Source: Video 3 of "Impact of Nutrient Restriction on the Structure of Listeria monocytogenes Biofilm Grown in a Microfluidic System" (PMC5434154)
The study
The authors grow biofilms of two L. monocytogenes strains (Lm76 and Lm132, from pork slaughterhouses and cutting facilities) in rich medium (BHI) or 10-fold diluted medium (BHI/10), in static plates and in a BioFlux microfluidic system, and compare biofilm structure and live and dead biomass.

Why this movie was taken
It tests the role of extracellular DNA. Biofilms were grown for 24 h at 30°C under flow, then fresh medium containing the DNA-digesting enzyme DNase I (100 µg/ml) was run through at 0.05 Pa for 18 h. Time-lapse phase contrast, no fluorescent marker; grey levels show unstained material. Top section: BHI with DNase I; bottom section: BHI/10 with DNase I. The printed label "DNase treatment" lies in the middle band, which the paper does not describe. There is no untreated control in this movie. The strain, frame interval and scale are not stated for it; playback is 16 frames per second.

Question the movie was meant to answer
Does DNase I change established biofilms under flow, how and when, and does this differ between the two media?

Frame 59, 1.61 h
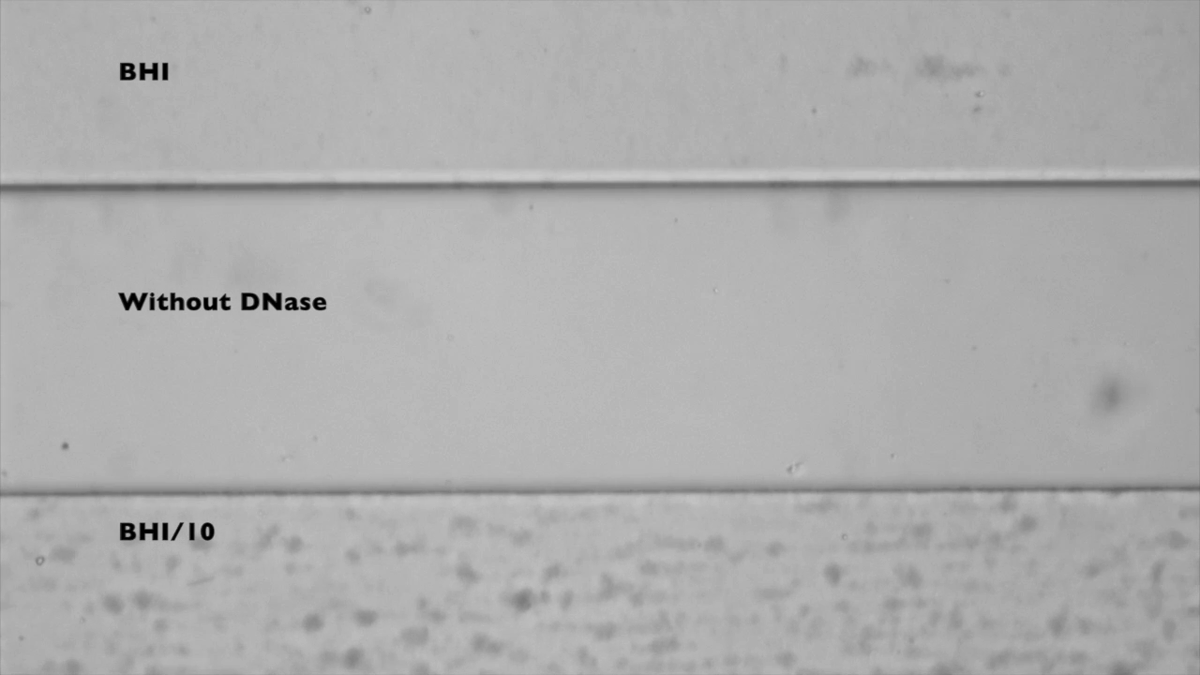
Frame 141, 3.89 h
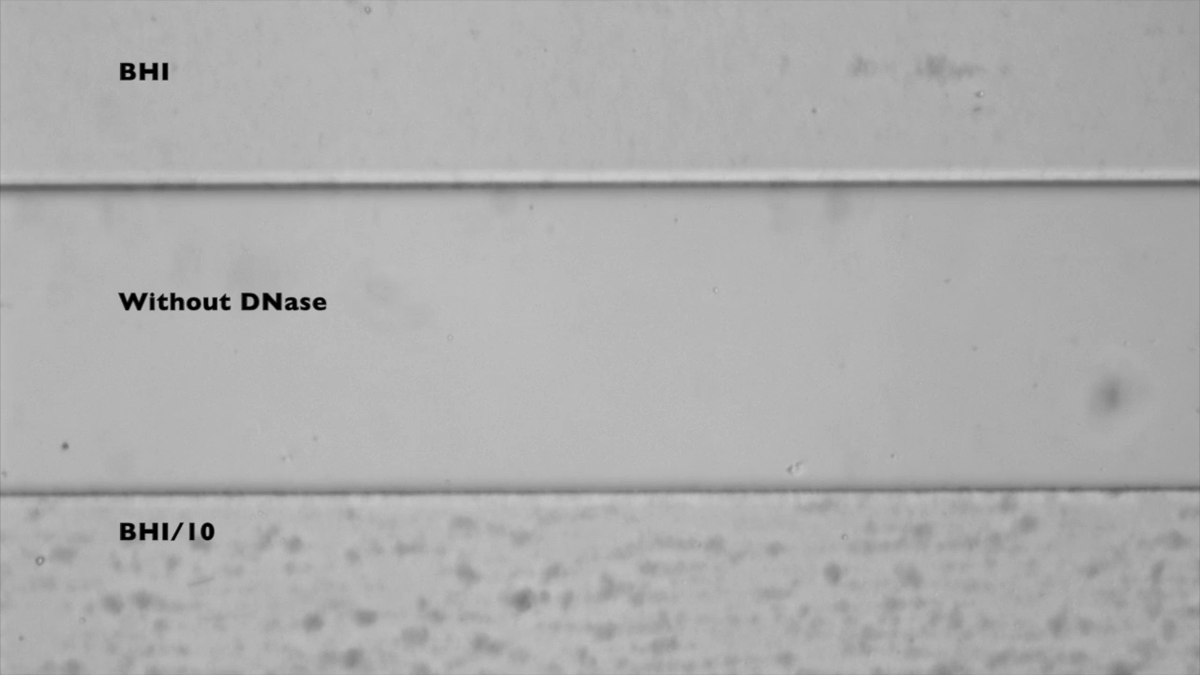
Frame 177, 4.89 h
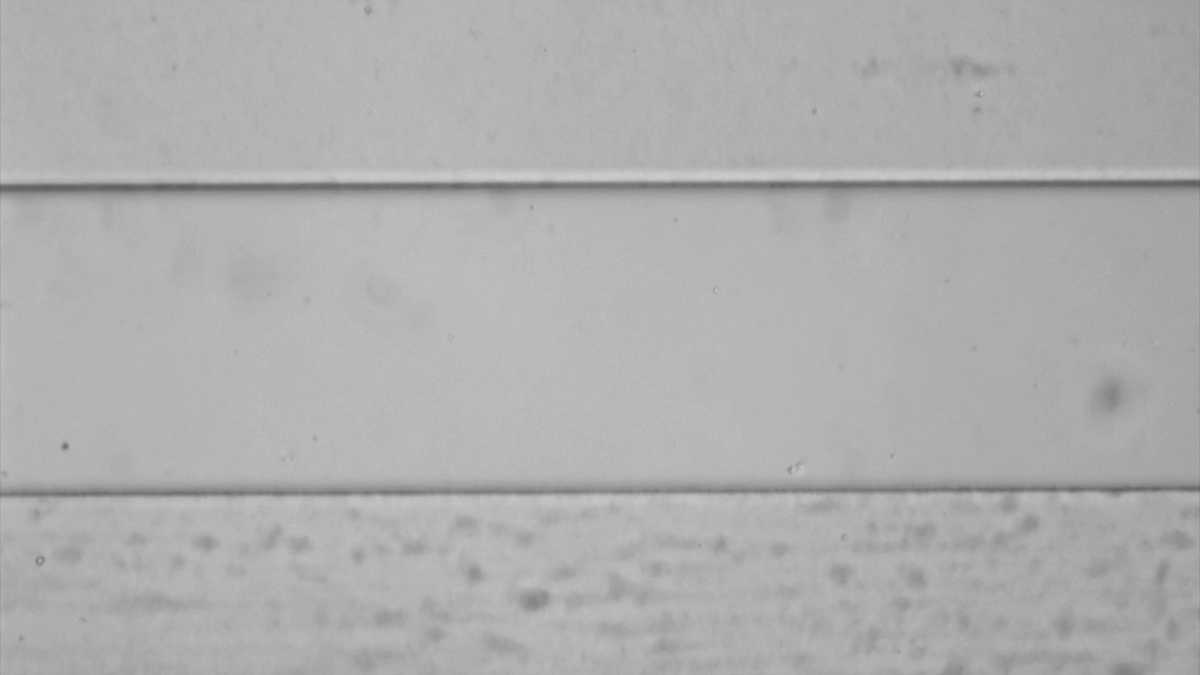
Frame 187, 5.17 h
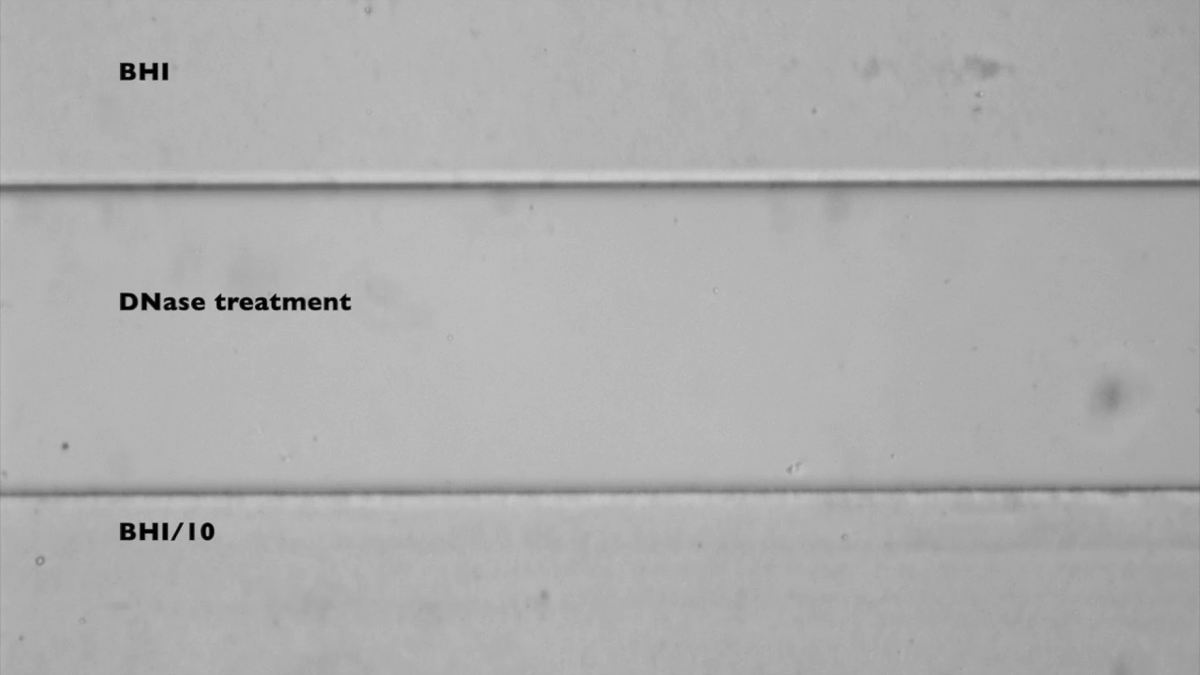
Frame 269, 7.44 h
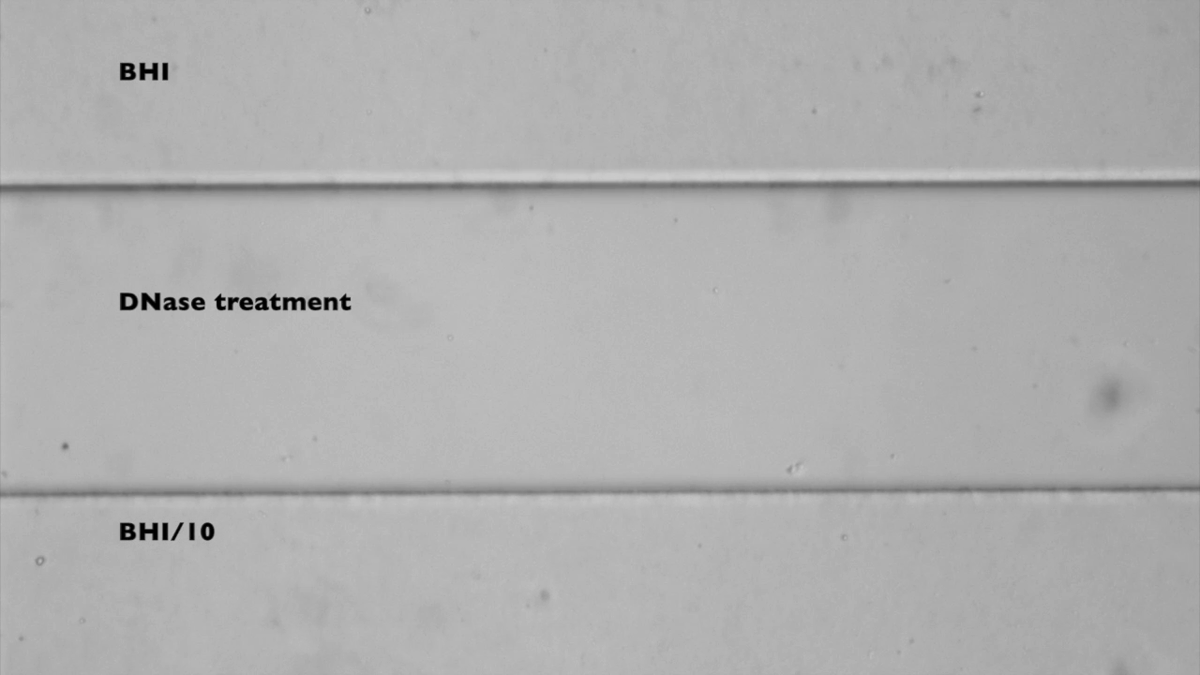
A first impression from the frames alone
Creep, then near-total avalanche of the BHI/10 biofilm, including the thin rows between clusters. Frames: clusters hold for hours, creep from about 4.7 h, accelerate, and are almost all gone by 5.17 h, with the last faint bands gone by about 5.56 h. Large clusters and thin interstitial rows leave in the same short window, and almost no basal layer is visible afterwards. Knowledge: gradual cutting of a load-bearing network can give a delay followed by sudden failure once too few links remain. Inference: extracellular DNA may serve as the surface anchor for nearly all visible biomass, not only as glue inside clusters. A stronger or restarted flow is the main alternative, because this movie has no untreated channel.

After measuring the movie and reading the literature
Listeria film creeps, then slides away under DNase
Around the time the movie's label changes to DNase treatment, one Listeria film in diluted medium slips slowly downstream and is swept away almost entirely, an effect the authors already describe and one that does not show whether DNA was holding the cells to the surface.

What cannot be tested comes first. No movie has inactive enzyme, buffer alone, a second dose or a DNA stain, and the true time of the switch is not given. So cause and mechanism are inferred.

What is seen: the single BHI/10 channel of Video S3 creeps and then empties. Its pattern holds within 0.1 px for most of the early movie. Deep rows then move 0.3 px by frame 167, 0.9 by 171 and 2.0 by 173, counted from frame 147, while the plastic wall stays still. Visible texture is 1% lost at frame 173, 63% at 181, 86% at 187 and 97% at 201. Rows beside the side wall clear about six frames after deeper rows.

Two facts go against the first reader. The long quiet phase is labelled 'Without DNase', and the label changes as the creep accelerates, so no delay under enzyme is shown. At frames 141-145 material in both channels also jumps downstream while the wall does not, and clumps in the BHI channel keep creeping before the label changes. A flow or medium change probably came first. The authors themselves write that the film detached on turning the flow on, within seconds, so the nominal hours are unsafe.

DNase remains the likeliest cause, though with few counts. In Video S4, one treated BHI/10 channel loses its pattern across a cut (match 0.14) while the one untreated channel survives the same cut (match 0.80). S4 does not repeat the creep: its treated pattern stays in place for about 260 frames under the DNase label.

Whether DNA is the surface anchor cannot be told. The cleared BHI/10 channel has no more fine texture than the BHI channel or bare plastic, yet BHI films stain as cell layers. A thin remaining layer would probably be missed. Figure 6 shows many single live cells on treated BHI/10 in both strains at 18 h. That resembles the reader's own refuting outcome, although regrowth is possible.

The main effect is in print. The source reports it and points to Videos S3 and S4. Earlier work on this species in diluted BHI found almost complete removal when flow resumed after DNase, imaged at the basal layer, and proposed DNA as an anchoring site. What is left is an accelerating creep and a wall-last order in one channel. The next step is the same switch with inactive enzyme and with buffer, a recorded clock, and a cell stain straight after clearance.

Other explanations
1. Flow restart or surge alone, about 12%. For: the step at frames 141-145 in both channels, continued creep of BHI clumps, and clumps passing even in the untreated S4 channel. Against: BHI/10 moves only about 0.1 px in the next 16 frames, then accelerates; untreated S4 film stays (1 of 1). A contributing load is likely.
2. Buffer salt or calcium (stock 150 mM NaCl, 1 mM CaCl2), about 5%; no buffer control.
3. Cohesive failure leaving a basal layer, against anchor failure. For: Figure 6 shows many single live cells on treated BHI/10 in 2 of 2 strains at 18 h, and the text reports small live cellular sticks. Against: regrowth or reattachment over 18 h. Unresolved; at least as likely as pure anchor failure.
4. Delayed network failure against late enzyme arrival. The labels favour late arrival; undecidable without the switch time.
5. Focus, drift or splice artefact. Excluded for S3; in S4 the cut hides the timing and course of the loss.

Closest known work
Nearest: PMC4686886 (opened). Same: L. monocytogenes, 24 h flow biofilm in tenfold-diluted BHI, DNase I at 100 µg/ml, almost complete removal when flow resumed, imaged at the basal layer (Figure 5); proposes DNA as anchoring site. Differs: strain EGD-e, 37°C, enzyme without flow for 1 h, still images; BHI biofilm unaffected. Left as new: only the accelerating creep and wall-last order, in one channel.
PMC5434154 (opened, source): reports the detachment.
PMC4498105 (opened): Campylobacter, static, biofilm undetectable after 5 min of DNase.
PMC3037945 (opened): Bordetella flow-cell biofilms disrupted by DNase; endpoint images.
PMC9544383 (not opened; abstract opening): model of matrix, deformation and detachment under flow.

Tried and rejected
Delay of hours under DNase: rejected, those frames read 'Without DNase'. Absent basal layer: not testable; after clearance fine texture is 0.384 in BHI/10, 0.370 in BHI and 0.428 in bare PDMS, so a uniform layer of the kind stained in Figures 1 and 2 would probably be missed. S4 as a timed repeat: rejected, loss is hidden by a cut. S4 shift at frames 267-285: about 73-75 px upstream in both channels alike, so not DNase creep; stage movement is likely, but the PDMS match did not confirm it. Whole-region registration in the S4 treated channel failed there (-554 px) and was replaced by template matching. Clusters before rows: weak signal. My earlier statement that BHI/10 creep begins at the label fade: narrowed, first sub-pixel motion is a few frames earlier.

